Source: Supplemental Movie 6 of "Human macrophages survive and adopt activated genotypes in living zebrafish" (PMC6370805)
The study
The authors inject human monocytes or macrophages into living zebrafish larvae, into the brain or the circulation, and examine what becomes of the human cells and how the host's innate immune cells respond.

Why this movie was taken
It is an inert-particle comparison for the cell injections. Polystyrene beads (1 µm, rhodamine, red) were injected into the hindbrain of a 2 days post-fertilization mpx:GFP larva, whose neutrophils are green. The methods describe the line as also carrying a red vessel marker (flk:mCherry); the legend and the on-screen labels mention only beads in red. The larva is anaesthetised and mounted in agarose. Top: overview of the larva, with a white box marking the imaged region (scale bar 500 µm). Bottom left: fluorescence with brightfield; bottom right: fluorescence only (scale bars 50 µm). Frames are average intensity projections of 3D stacks, one per minute, starting about 1 h after injection; the printed clock runs from 00:00 to 02:19 (h:min), although the legend says 3 h.

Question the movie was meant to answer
How do the host neutrophils behave in the region of the injected beads over the first hours after injection?

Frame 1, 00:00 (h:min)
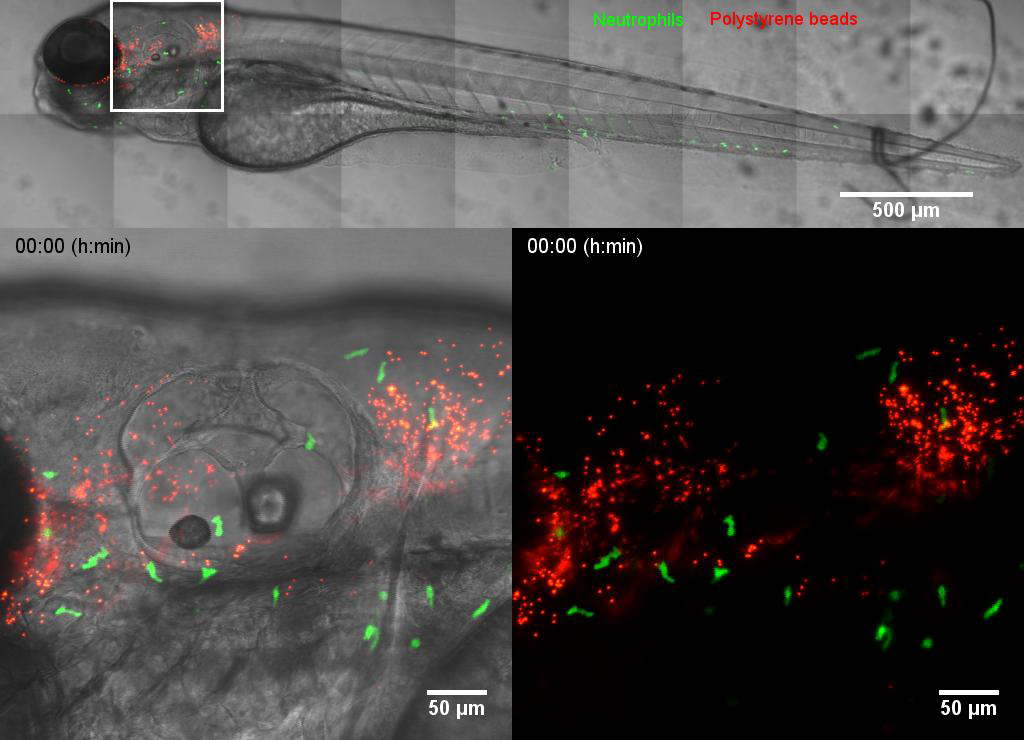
The system is the innate immune surveillance of a zebrafish larva's head, challenged with particles that carry no microbial or cellular signals of their own. Neutrophils, marked by GFP from the mpx promoter, are fast amoeboid cells. In other zebrafish work they leave blood or tissue reservoirs and follow cues such as chemokines, hydrogen peroxide (PMC3629559) and the lipid mediator leukotriene B4 (PMC7372224) toward wounds or microbes. The beads offer only a surface to touch or engulf, so the movie asks whether neutrophils gather on inert material or respond mainly to the injection injury. Macrophages, the other main phagocytes, are unlabelled, so their uptake of beads would be missed.

About an hour after injection, the beads lie in two main fields, one between eye and ear and a denser one behind the ear. Others overlie the otic vesicle, recognisable by its two otoliths, but may lie deeper, since the injected hindbrain is medial to the ear. Some 15 to 20 neutrophils are dispersed, many ventral to the ear. About six overlap beads, roughly what the beads' quarter share of the tissue would give by chance, so they have not massed there. Many are elongated or bent, suggesting active crawling. A depth projection cannot distinguish contact or uptake from superposition. The diffuse signal forms no sharp vessel network like that in the study's vessel-labelled larvae, so out-of-focus beads are likelier than the vessel marker, though a few faint streaks leave this open.

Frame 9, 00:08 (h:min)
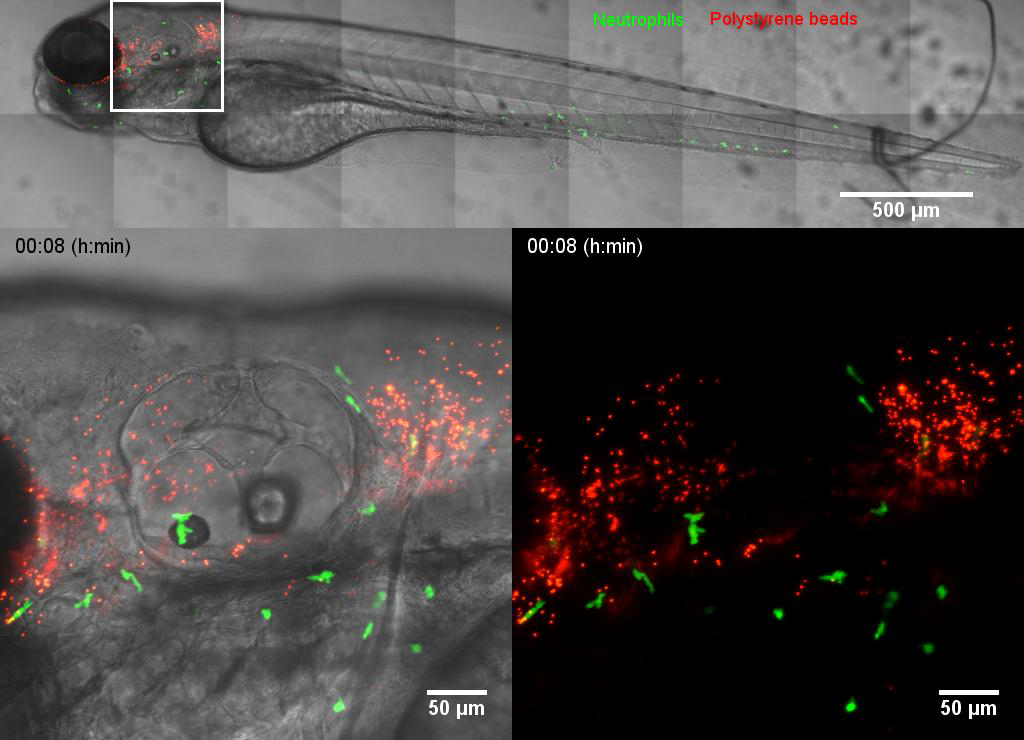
Over these eight minutes the neutrophils patrol actively, with no shared movement toward the beads. One crawls tailward beneath the ear, covering nearly 100 µm at about 12 µm/min, while another descends the ear's posterior side. Cells stretch, bend and round up along the way, as expected of amoeboid migration driven by actin protrusion and rear contraction. The beads stay put to within about 1 µm, so the tissue itself is hardly drifting.

Encounters with beads vary. Behind the ear, a neutrophil reaches the edge of the dense bead field, then moves back toward the ear margin, while the dimmer cell among those beads wanders within them and ends about 25 µm from its start. Near the eye, one cell leaves view and another enters, stretched across beads. This suggests that contact alone does not reliably hold neutrophils, though uptake cannot be judged.

Two neutrophils converge from opposite sides over the anterior otolith and overlap. A local attractant released by one cell or by tissue is possible, but so is a chance crossing at different depths.

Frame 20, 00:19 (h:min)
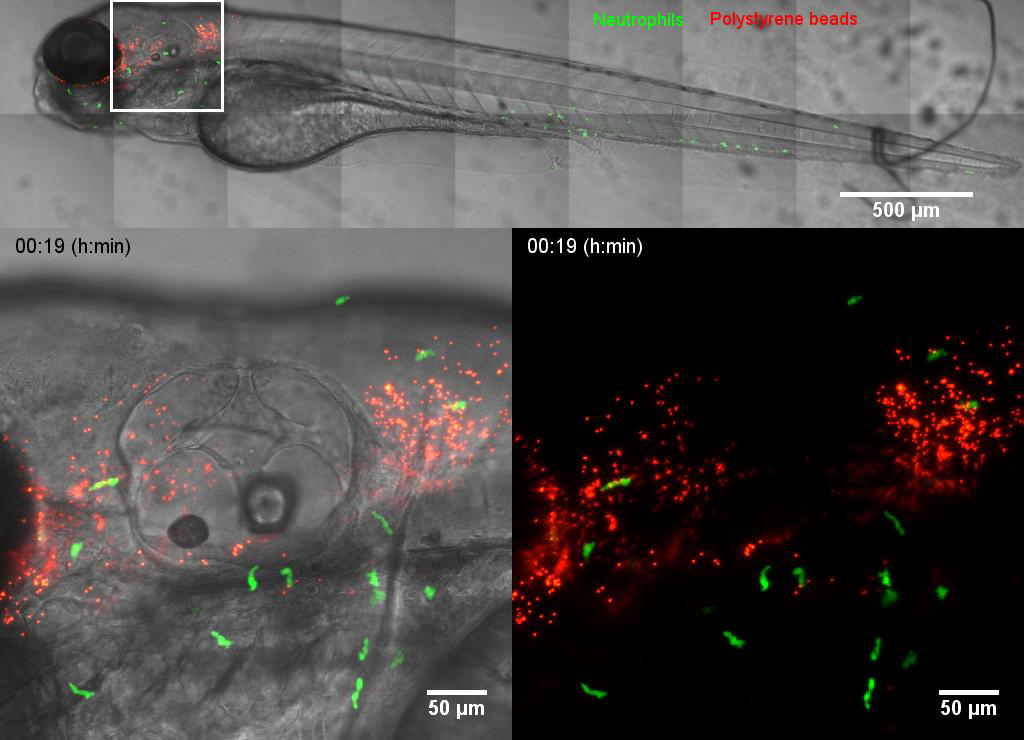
The neutrophils keep searching without settling. The pair over the anterior otolith separates within two to three minutes: one passes the posterior otolith to the ear's lower margin, while the other leaves ventrally. Such a brief meeting favours a chance crossing or short-lived cue over a growing swarm, in which neutrophils would be expected to accumulate.

Beads do not stop the cells. One neutrophil travels from below the eye, through the bead field, to the ear's front margin, about 140 µm at 12 to 13 µm/min. Its signal overlaps beads, but uptake remains unproven. The dim cell behind the ear, which had been wandering locally, now moves dorsally through the dense beads, and a neighbour from the ear margin probably joins it.

Other neutrophils head to the dorsal surface or ventrally away, so bead-field occupancy rises only slightly, by about two cells. This divergence fits individual patrol, perhaps primed by injection injury, better than one strong gradient from the beads.

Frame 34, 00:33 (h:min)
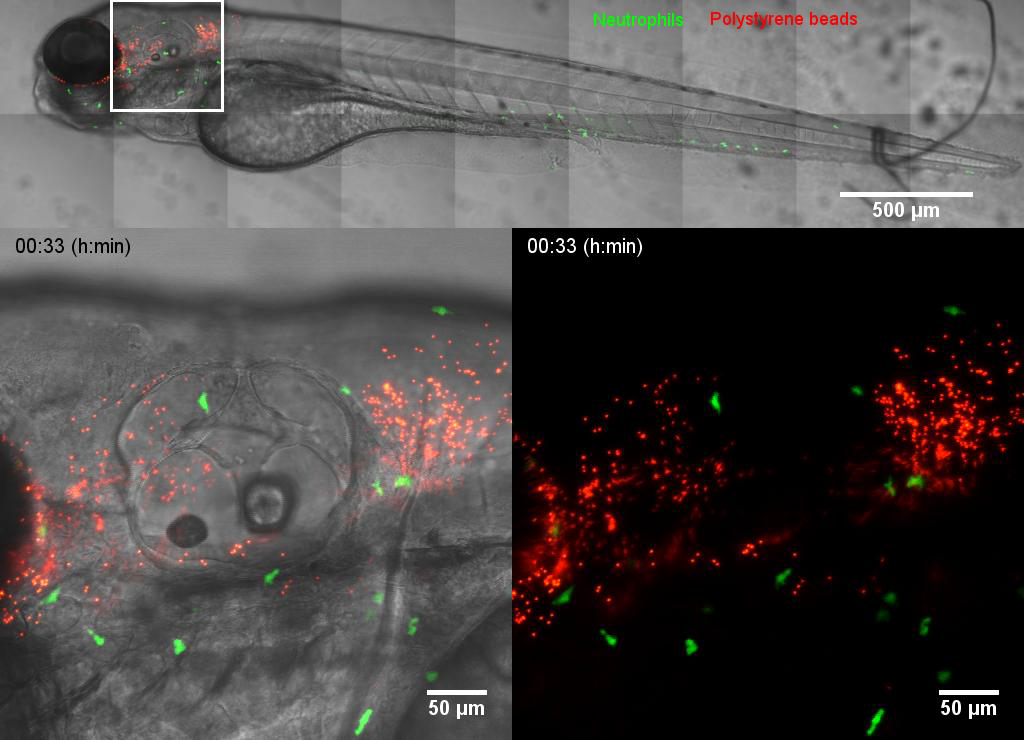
The neutrophils turn over around the beads rather than build up there. The two cells that were inside the dense field behind the ear both leave it: one crawls to the ear-facing edge and on to the ear's upper rear margin. The other goes tailward, and is probably the cell now at the dorsal surface. Meanwhile two cells climb from beneath the ear and reach the field's lower edge. Last interval's small rise in occupancy therefore looks like passing traffic, not early recruitment.

Near the eye, one neutrophil leaves the beads ventrally while another, probably from beneath the ear, arrives at their lower border. The cell at the ear's front margin curves up and over the otic vesicle at about 9 µm/min, perhaps guided by its wall, although depth is unresolved.

The bead pattern stays intact as cells depart, so there is no sign of bulk bead removal, though uptake of a few beads could be missed. Motility stays high without retention, consistent with weak or no stop signals from polystyrene.

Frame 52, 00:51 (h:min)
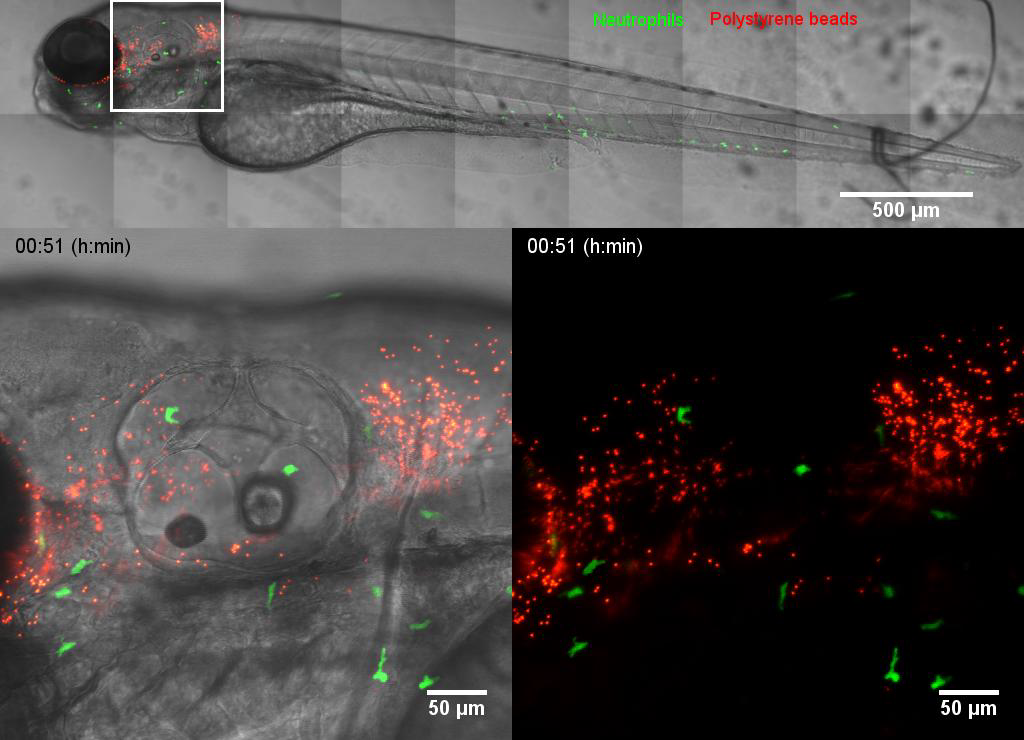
The neutrophils keep searching, but by repeated turning rather than straight travel, and still without accumulating on beads. One beneath the ear stretches across beads at the otic floor, then returns almost to its starting point. Another reaches the ear's roof, reverses and descends over its front half. The rear-margin cell covers about 100 µm down past the posterior otolith at 9 µm/min, then heads back up. Such reversals suggest weak or changing cues.

Of the two cells at the lower edge of the dense field, one departs ventrally. The other probably moves up, and a dim cell then shuttles along the ear-facing edge, leaving the field's interior nearly empty of neutrophils. Near the eye, one or two arrive at the lower bead border.

Not every cell moves: a faint signal among the eye-side beads stays put, perhaps a resting or bead-engaged neutrophil, or autofluorescence. A dim cell beneath the ear, with few beads nearby, is equally still, so pausing need not mean bead capture.

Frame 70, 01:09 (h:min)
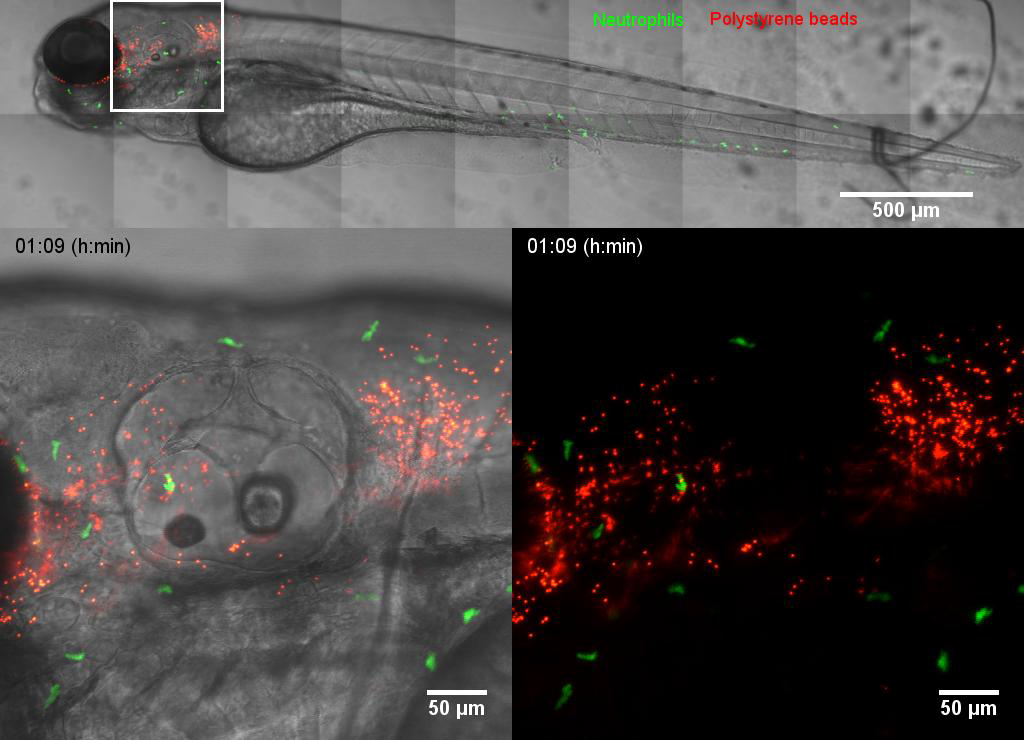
The neutrophils continue to enter and leave the bead fields, and meet briefly at the front of the ear. One climbs from the eye-side field's lower border and crosses the beads toward the ear's front margin, about 90 µm at 12 µm/min. At 01:03 it merges in projection with a second cell arriving from the posterior otolith. They are distinct again within a minute or two, one moving onto the front of the ear and the other back among the eye-side beads. Whether they crossed or each turned back cannot be told, but either way this is a brief encounter rather than a swarm. Beads coincide with the ear-front cell, but stationary beads could account for that.

The ear-roof cell reverses again and leaves dorsally, while another creeps headward beneath the ear. Behind the ear, the dim edge cell probably enters the upper dense field and lingers for about 15 minutes. This may reflect local probing or bead handling, without wider recruitment. A neighbour descends from the dorsal surface.

The faint eye-side signal, in place since the start, moves some 25 to 30 µm dorsally at about 00:54, before the climbing cell reaches its spot. That favours a paused or deep neutrophil over fixed autofluorescence. The dim cell beneath the ear remains nearly still.

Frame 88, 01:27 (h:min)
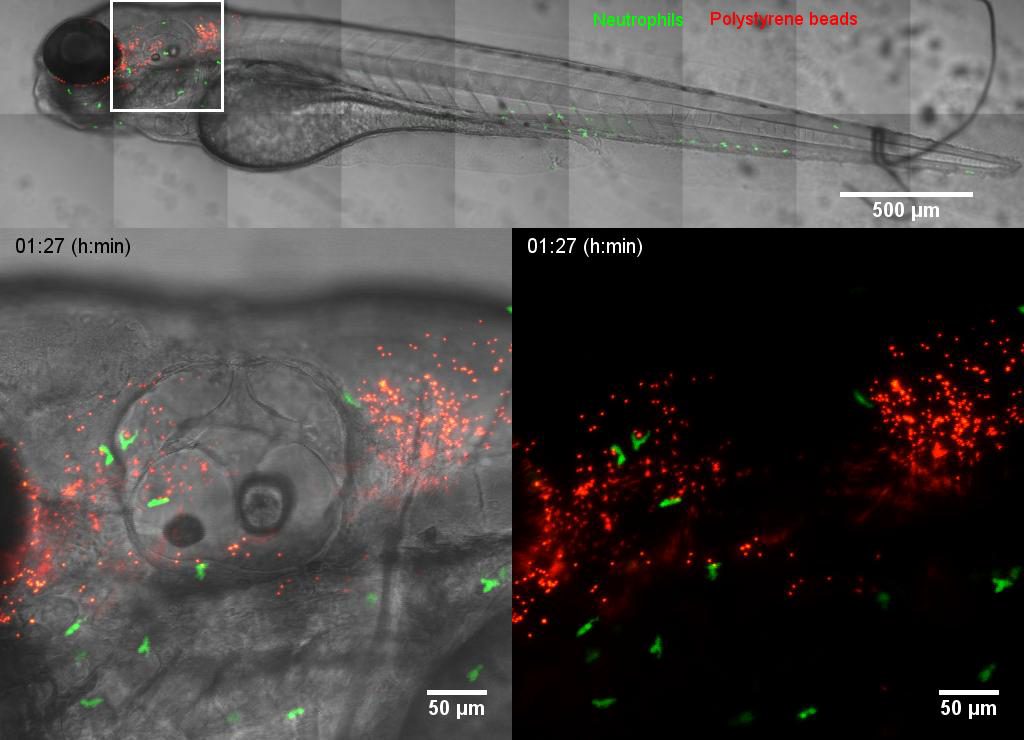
The neutrophils still patrol individually, but three now sit around the front of the ear, the closest grouping so far on scattered beads. The ear-roof cell turns headward and descends the front margin, covering about 190 µm at 10 µm/min. From the eye-side field, another probably climbs to meet it, and the two remain side by side from about 01:21. The cell near the anterior otolith shifts only slightly, so it may be probing locally. A shared local cue or bead handling could slow them, but three cells are too few to call a swarm.

Elsewhere, the beads fail to hold neutrophils. Other eye-side cells leave, and the dim cell in the upper dense field crosses it and disappears from view. A dorsal neighbour descends to that field's ear-facing edge and lingers without entering deeply. Beneath the ear, a neutrophil stretches over beads along the otic floor, then turns back, repeating the earlier reversals. The bead pattern is essentially unchanged, and uptake remains unproven.

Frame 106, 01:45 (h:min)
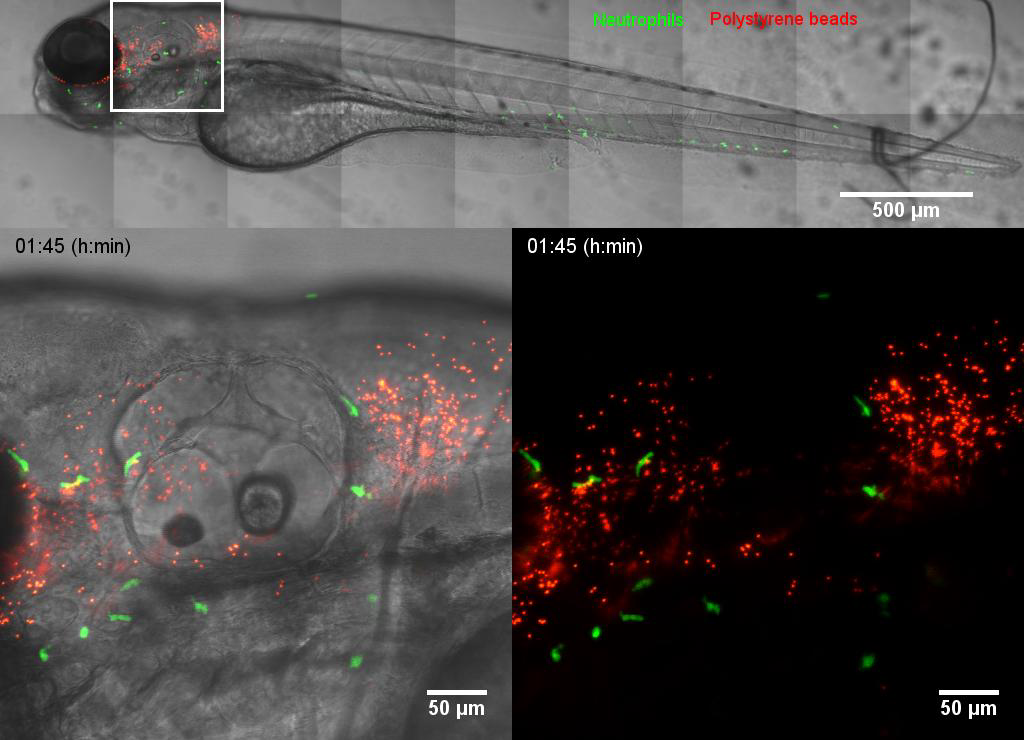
The neutrophils break up the small gathering at the front of the ear, so it did not grow into a swarm. The pair separates, and the cells there keep re-pairing: two touch or overlap near the anterior otolith around 01:33, part, and two overlap again at the front margin at 01:42. Three minutes later one is at the ear margin and another is stretched across eye-side beads. A brief local cue is possible, but so are repeated crossings in a confined space.

Two neutrophils enter the dense field from its tailward side around 01:33. Its interior is nearly empty by 01:39, and a later visitor has also gone by 01:45. Another climbs from below, skirts the field's lower border and reaches the ear's rear margin. The ear-facing edge cell probably loops down and over the rear of the ear, returning almost to its start. The dim cell beneath the ear stays put. High motility with little retention, and an intact bead pattern, still fit patrol around beads that offer weak or no stop signals.

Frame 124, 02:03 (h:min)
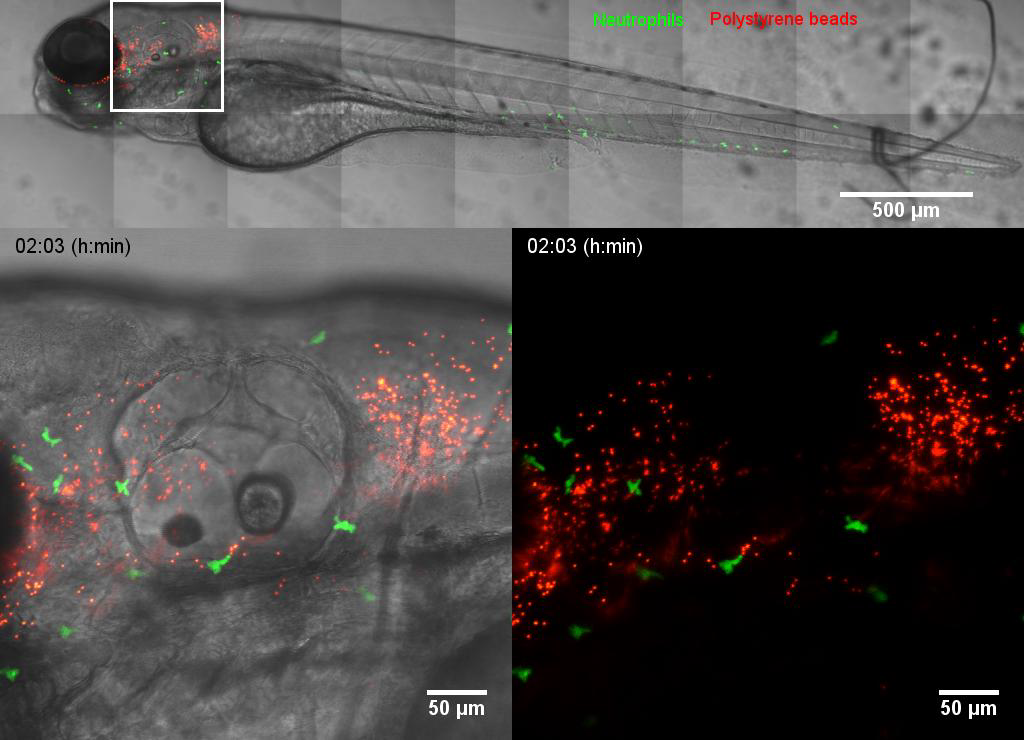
The neutrophils keep redistributing, with groupings that form and dissolve within minutes. About four line the otic floor and rear margin by 01:54, and two then pass close to the posterior otolith, overlapping its ventral beads. By 02:03 one remains on the floor while the other is at the rear margin. This again favours converging routes or a short-lived cue over a self-amplifying swarm.

The neutrophil at the ear-facing edge of the dense field enters it at about 01:50 and crosses its upper, sparser beads tailward, pausing for a minute or two at 01:54 to 01:55 as a bent, stretched cell. At the far side, around 01:58, it meets another neutrophil arriving from the tail. The two overlap briefly and part, and by 02:03 the field's interior has no visible neutrophil. Passing these beads with only a short pause argues against strong retention, although this route skirts the densest core. At the front of the ear, another probably loops dorsally and headward, then descends toward the eye side, where four cells are now spread out among and near beads. That modest rise may be traffic rather than recruitment.

The bead pattern persists, so uptake remains unproven; the dim cell beneath the ear still barely moves.

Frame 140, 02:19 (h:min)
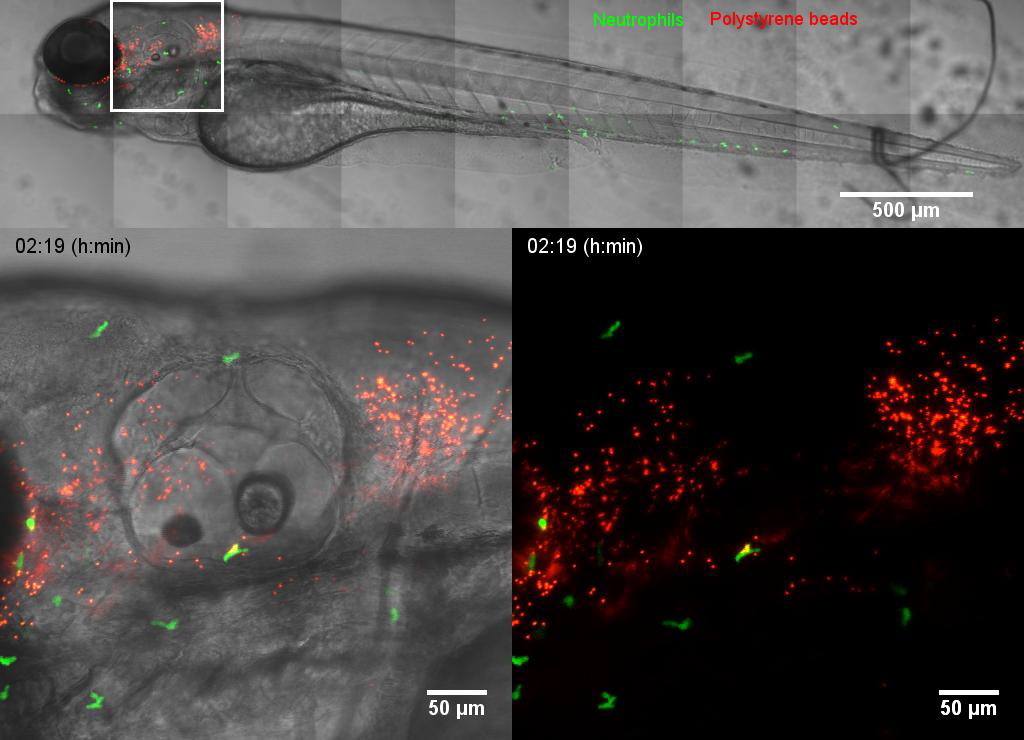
The neutrophils end the movie as they began, patrolling as individuals without massing on beads. None is visible inside the dense field behind the ear during these 16 minutes. Eye-side occupancy stays at about three to four cells, roughly one more than before, but builds no cluster: two cells stretch end to end across those beads at 02:06, then disperse. At 02:19, one compact cell and a dimmer one overlap beads beside the eye, while several others lie ventral to the field.

The rear-margin neutrophil drops ventrally past the dim cell beneath the ear and is lost to view. That dim cell probably shifts at last, so it was more likely paused than fixed. Along the otic floor, another crawls headward, turns back and overlaps the posterior otolith's bead cluster, perhaps probing or engulfing, although the beads stay put. A dorsal cell reverses and travels headward to the ear's roof at about 13 µm/min.

Over the whole movie, high motility, frequent reversals and a bead pattern that shifts only with the tissue argue against strong or lasting recruitment by polystyrene. Injury-primed patrol remains a guess, and uptake by unlabelled macrophages is untested.

